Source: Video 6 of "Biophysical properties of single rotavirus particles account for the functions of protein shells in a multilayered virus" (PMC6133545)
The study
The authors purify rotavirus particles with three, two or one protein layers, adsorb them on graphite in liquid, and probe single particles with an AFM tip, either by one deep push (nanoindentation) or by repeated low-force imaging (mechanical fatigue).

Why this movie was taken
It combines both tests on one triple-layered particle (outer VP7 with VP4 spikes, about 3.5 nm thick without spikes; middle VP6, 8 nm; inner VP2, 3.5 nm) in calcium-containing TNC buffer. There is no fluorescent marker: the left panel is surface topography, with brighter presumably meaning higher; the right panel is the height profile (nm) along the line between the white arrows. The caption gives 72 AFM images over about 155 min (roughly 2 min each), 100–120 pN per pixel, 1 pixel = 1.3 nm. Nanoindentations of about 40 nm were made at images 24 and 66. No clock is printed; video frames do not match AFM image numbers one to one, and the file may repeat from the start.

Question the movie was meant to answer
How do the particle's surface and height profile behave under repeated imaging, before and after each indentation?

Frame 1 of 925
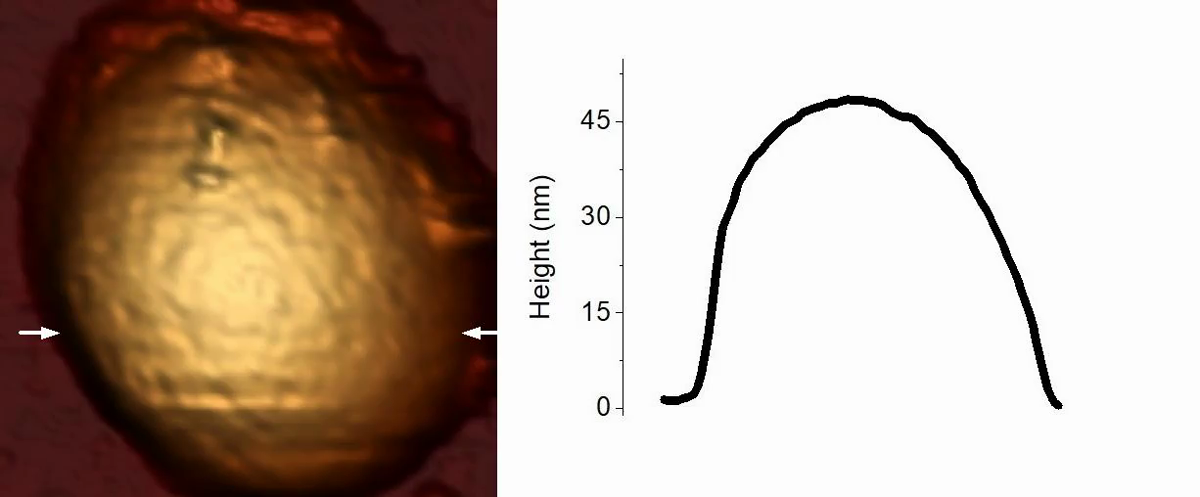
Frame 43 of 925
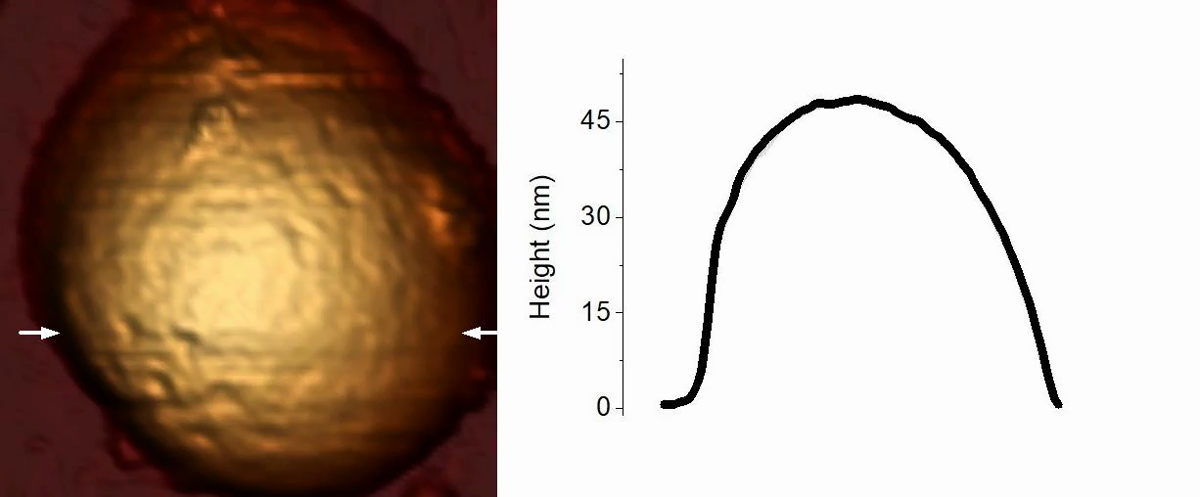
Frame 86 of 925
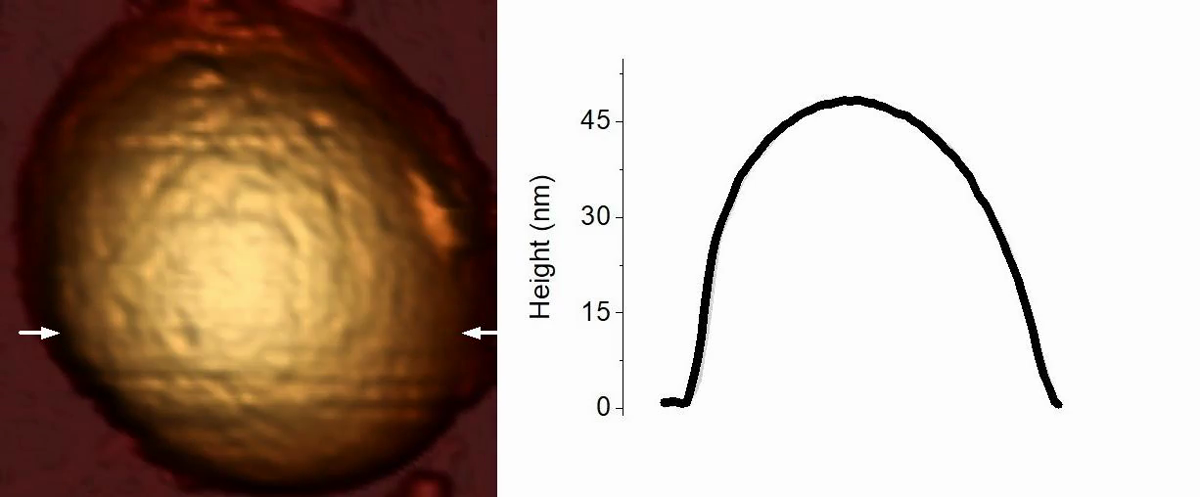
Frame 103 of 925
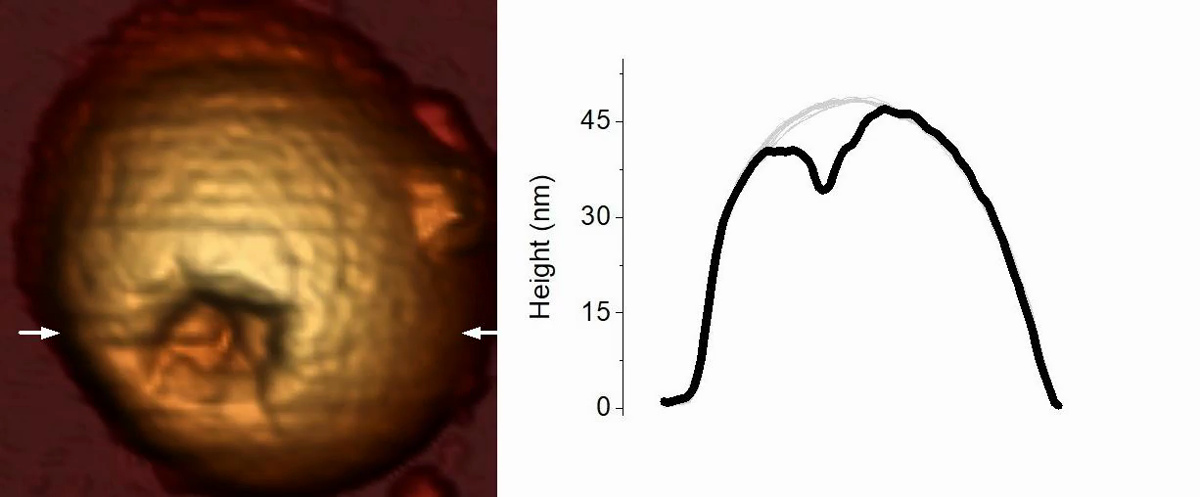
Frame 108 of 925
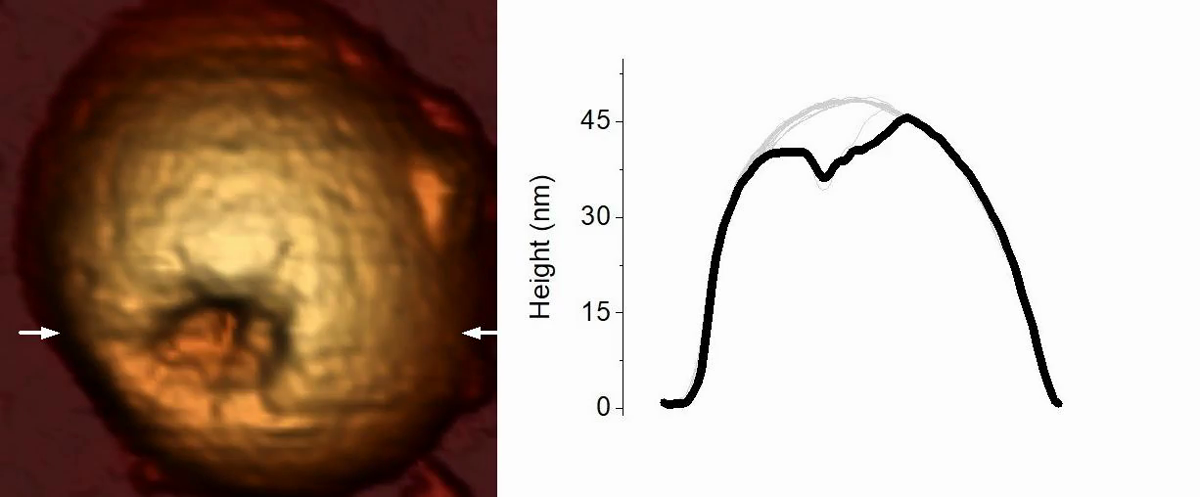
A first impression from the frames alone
A shallow notch recurring before the first push marks where the broken wall later stops. Seen: small dips recur at nearly the same place on the profile (frames 1, 29, 58, 67, 77), and by frame 96 there is a clear notch of about 1 nm with a short groove in the topography. After the push the crater's summit-side wall lies in line with that groove. A small notch reappears close to it at frames 108-116, and the profile's high shoulder settles at almost the same position and stays there to frame 277. The earlier notes called the notch a loosened capsomer or tip contact and did not link it to the later rim. Inference: a weak seam in the VP7/VP6 lattice, perhaps strained by gentle scanning, may have existed first and guided or stopped the break. The push would then have released a boundary that was already there. Coincidence with the curvature near the summit, or a repeated tip effect, remains possible.

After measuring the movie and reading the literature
Small groove near later wound, link unproven
On one rotavirus particle a shallow surface dip suddenly became sharper four scans before the particle was pushed open, and about 4% or less of the later wound's edge lies beside it, but tests of the whole edge give no sign that the dip guided the break.

The claim that a weak seam guided the break is not supported. None of 12 comparisons between the wound rim and earlier dark grooves beat randomly placed rims, and two needed tests could not be run: trace against retrace, and another particle scanned before a push. Everything below concerns one particle and one push.

The dip itself is there. A triple-layered rotavirus was imaged gently 24 times before the push. In 14 of the first 20 images the profile is locally concave at one spot, though weakly and with a few nanometres of wander. In all four images just before the push it is a clear notch of 0.9-1.0 nm, fixed to within 0.6 nm, and a dark groove lies at the same place in the topography. The change came in one step.

What changed is less clear. The notch floor fell by only 0.2 nm in the first of these images and 0.6 nm in the next three; the shoulders rose by up to about 0.8 nm. Fine texture at the upper right rose too, while the left dome did not. Other pits darkened, and the left flank sank, one or two images later. A local change of the shell is my preferred reading, but a changed tip remains possible.

The match with the wound is short. The movie's profile lies at row 297, above the arrows. There the first lip after the push stood about 5.5 nm inside the notch, and the notch itself was not visible on that profile. One image later the strip between had sunk by about 4 nm, and the lip peak lay within 3 nm of the notch in 19 of 20 sampled images. In two dimensions, groove and rim run side by side for about 20 rows, roughly 4% or less of the rim. Higher up they are 8-16 nm apart; lower down the rim continues without a groove. The most persistent earlier pit lies inside the wound.

A similar groove arises in Video 1 without a push; four viewed frames of Video 5 show none. The passages read do not mention the groove, and Fig 6A's #24 panel appears to show image 1. Scanning-induced defects that seed cracks are known in adenovirus.

Seen: a recurring dip, a sudden notch and a short stretch of nearby rim. Untested: its cause, the layer involved and any effect on the break.

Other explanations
1. Tip or imaging change that made an old pit look sharper (about 25%). For: shoulders rise and upper-right texture increases at image 21; at images 22-23 other pits darken (B -51, E -42) and the left flank drops 0.4-1.8 nm. Against: left-dome texture does not rise (7.1-7.5 against 6.7-10.2), and only A leaves its earlier range at image 21. Trace and retrace, the decisive test, are not available.
2. Weak seam that guided or stopped the break, the first reader's reading (about 10%). For: at x=886 the strip inside the notch fell from 47.0 to 43.2 nm between images 25 and 26, and the lip then stayed near the notch. Against: about 4% or less of the rim overlaps; the upper groove is 8-16 nm away; 0 of 12 rim tests significant (p 0.11-0.81); the most persistent earlier pit, at (190,330), lies inside the wound.
3. The lattice repeat sets both the pit and the stopping row, with no prior weakness (about 10%). For: recurring pits at several sites. Against: no capsomers were assigned; untested.
4. Summit curvature alone: rejected for images 21-24, where sagitta turns clearly negative only at the notch.

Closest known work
Nearest opened: PMC3595926 (passages), adenovirus imaged repeatedly at ~100 pN; penton vacancies seed cracks that grow and merge. Same: gentle scanning creates local defects, and fracture grows from them. Differs: the defects are lost vertices that start cracks; no pre-push groove is compared with a wound rim in the passages read.
PMC13031453 (review, passages opened): repeated scanning opens rifts along TMV. Same: fatigue rifts. Differs: rod-shaped virus, no push after the rifts.
PMC6133545 (source, opened): same particle; groove not mentioned in the passages read.
Not opened, search results only: PMC4520240, PMC10081844, PMC13330545. Checks returned no direct match.
Left as new: only the description, in one rotavirus particle, of a ~1 nm groove four images before a push and beside a short part of the later rim.

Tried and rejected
Came out against the link: 0 of 12 permutation tests of rim darkness significant (p 0.11-0.81; a rough test, since random rims cross uneven dome regions). Could not be run: trace against retrace, raw height maps, other indented particles, quantitative groove search in Videos 2-5; the 40-call budget is spent, so no further test was possible at this revision.
Profile at the arrow row: rejected. Phase-correlation registration: unreliable (errors 0.79-0.98), so maps are not drift-corrected; profile edges scatter by several px. Colour-derived heights: noisy (about 1.2 nm rms above 25 nm), so notch depth comes from the printed profile only.
Corrected from my first draft: groove-rim distances, the range of the wall positions, the claim that pit E did not darken at image 21 (it did, within its earlier range), and the word "deepened", since shoulder rise gives much of the notch.

